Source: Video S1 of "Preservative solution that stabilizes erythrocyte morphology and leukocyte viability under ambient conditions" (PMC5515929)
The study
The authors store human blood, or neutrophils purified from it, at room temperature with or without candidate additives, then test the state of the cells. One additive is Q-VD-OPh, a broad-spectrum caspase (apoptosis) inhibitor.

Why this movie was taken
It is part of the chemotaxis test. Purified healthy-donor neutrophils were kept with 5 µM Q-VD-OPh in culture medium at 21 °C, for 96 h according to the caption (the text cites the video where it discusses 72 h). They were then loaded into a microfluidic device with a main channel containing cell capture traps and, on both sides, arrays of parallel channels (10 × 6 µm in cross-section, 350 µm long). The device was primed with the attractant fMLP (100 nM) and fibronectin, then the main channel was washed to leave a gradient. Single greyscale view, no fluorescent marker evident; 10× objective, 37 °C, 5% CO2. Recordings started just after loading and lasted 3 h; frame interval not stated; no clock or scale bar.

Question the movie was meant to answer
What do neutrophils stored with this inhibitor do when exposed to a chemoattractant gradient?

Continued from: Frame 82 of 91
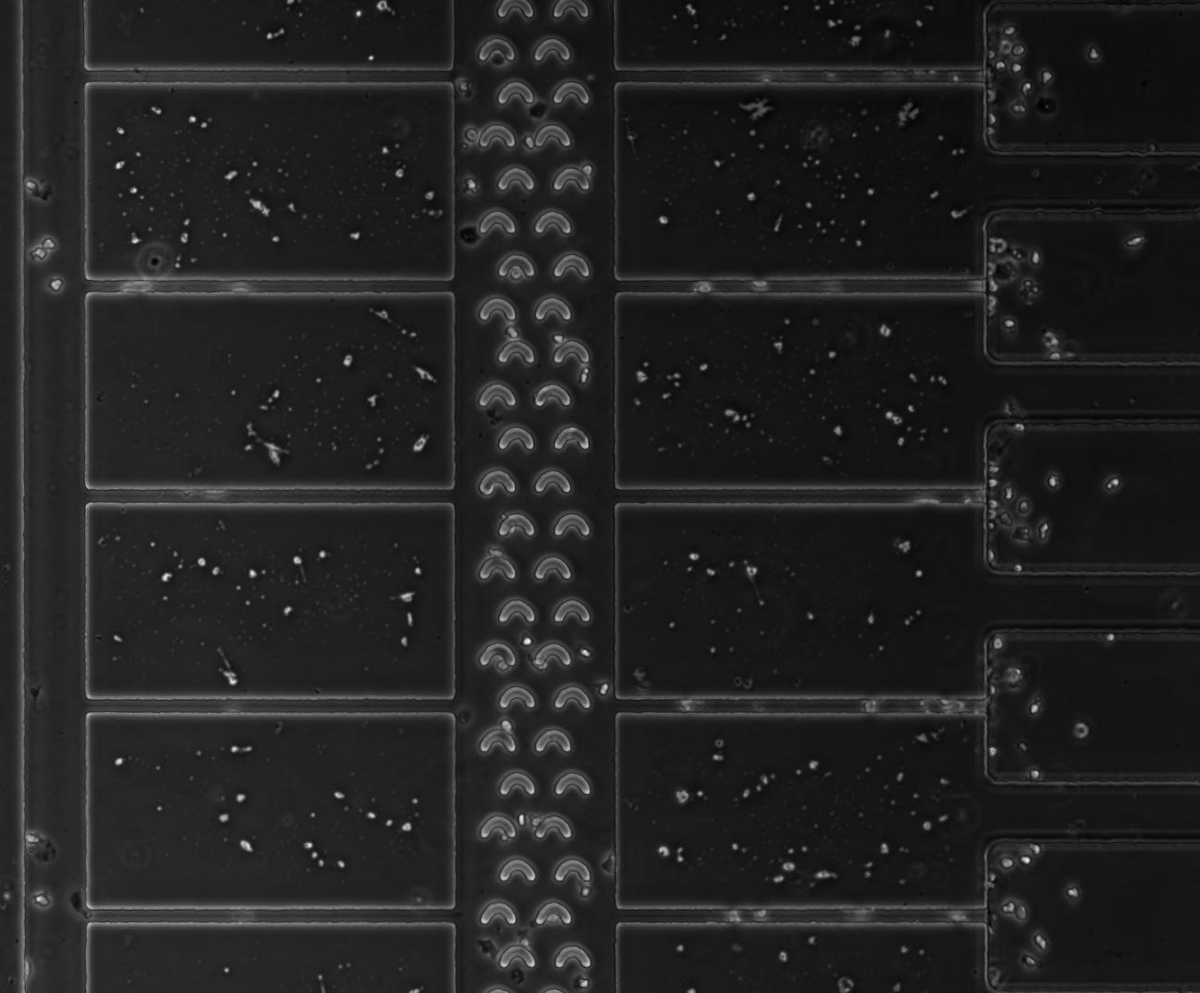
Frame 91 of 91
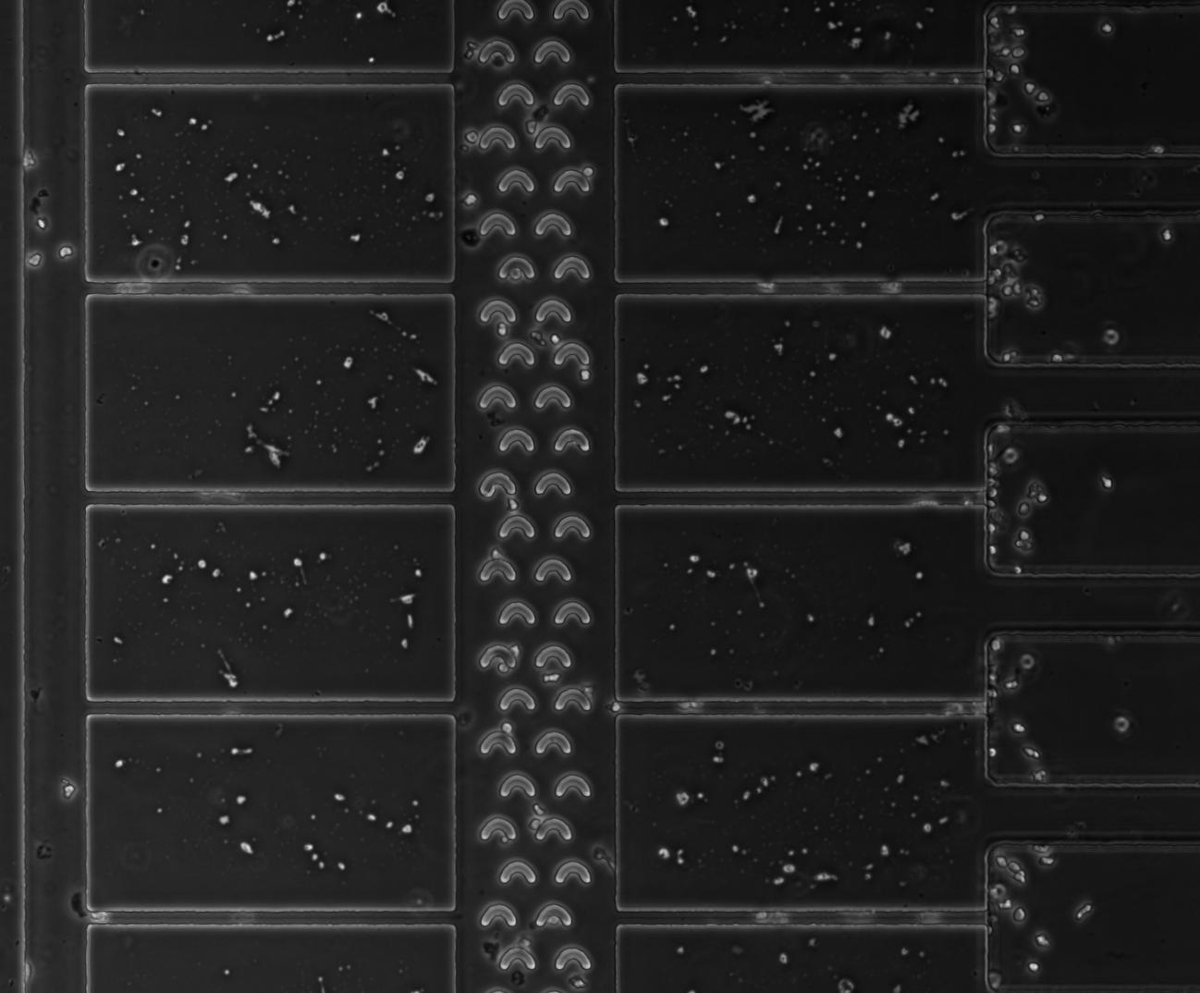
The stored neutrophils are still migrating as the recording ends, a few runners moving among cells that have stopped. In the second right-hand channel, the newcomer catches the mid-channel resident, lies against it for about two frames, and a cell then emerges ahead at the newcomer's pace, near 10 µm/min with even frame spacing, while one remains at the resident's place. Squeezing past is the simplest reading, although an exchange of roles is possible. In the fourth channel the runner joins the cells compacted against the outlet as another reaches the mouth. In the lowest, one recruit reaches the outer train and another enters and draws level with the long-stalled cell. The third channel's outlet group stays put, now for about 66 min.

On the left, an outer-channel cell enters the lowest outlet heading inward, so exploration against the original gradient persists. Beyond the right-hand outlets about 55 cells are in view, the farthest about 170 µm out.

Overall, caspase-inhibited storage left motility and outward migration in many cells, though unevenly. Without an fMLP-free or fresh-cell control here, the movie supports chemotaxis but cannot quantify how normal it is.

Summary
Stored human neutrophils kept the machinery to polarize and squeeze through narrow channels. From other work, FPR1 senses fMLP, Rac-driven actin extends the front and myosin retracts the rear. Times assume 91 frames spread evenly over 3 h.

Most cells began among the traps; one was already in a channel mouth, and two more had entered by 4 min (frame 3). By 10 min (frame 6) all ten visible channels were occupied, and earlier occupants had moved outward at about 13–28 µm/min. The first apparent completion came at 16 min (frame 9).

The arrays then diverged. On the left, reversals began by 20 min (frame 11), and from about 54 min (frame 28) cells crawled in from the outer channel, crossing four of the five channels to the main channel before this traffic stopped near 100 min. The right kept recruiting and delivering cells into compartments, which held none at the start, about 25–30 by 60–68 min, about fifty by 114 min and about 55 at 180 min. Entries there fell in the second half. Some cells stalled for an hour or more, but runners apparently squeezed past them, so stalled cells did not simply plug the passages.

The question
Exposed to the gradient, many stored neutrophils polarize within minutes, migrate toward both sides and, on the right, keep doing so for 3 h. The movie answers clearly that they can move (frames 3–9, with late runs in frames 51–58, 75–79 and 85–91). It answers only partly whether they chemotax. Early outward movement on both sides and sustained accumulation on the right favour guidance, but confinement alone promotes straight runs, and left-hand reversals (frames 11, 24–49) show directionality was not uniform. In the companion movie of untreated cells stored 96 h, fewer cells are loaded, yet individuals run at comparable speeds early; channel entries stop by about frame 46 and nearly all motion has ceased by the end. That fits longer-lasting motility with Q-VD-OPh, but one field each with unequal loading is not proof. In another study, Q-VD-OPh-treated neutrophils still migrated toward fMLF through day 5, more slowly on days 3–4, with directionality reduced only on day 5 (PMC11706505). This movie has no fMLP-free or fresh-cell control and no caspase or viability readout.

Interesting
1. Right-hand channels open into separate compartments, left-hand ones into a shared outer channel, and only the right sustains export. Untreated cells also run inward on the left, so the asymmetry probably comes from the device, not the inhibitor. Compartments may store fMLP that the open channel loses; that cause is a guess. Image a fluorescent tracer of similar size, and track cells in uniform fMLP.

2. Neutrophils in one channel can turn opposite ways (frames 13–15). One halted for about 20 min and moved off only when another reached it (frames 37–50), one shuttled back and forth for over an hour, and others never moved again while runners went by. Reversible repolarization and lasting failure may coexist. I am confident about the movements, less about identity at contact, and not about causes. Combine an actin or PIP3 reporter with viability and caspase dyes.

3. Emerged neutrophils disperse into the compartments mainly after frame 58, but several of the farthest look rounded at the end (frame 91), whereas early arrivals looked flatter (frame 19). They may lose adhesion, polarity or FPR1 responsiveness. Confidence is low at 10×. Image calcium and shape at higher magnification, then add fresh fMLP or LTB4; compare with fresh cells.

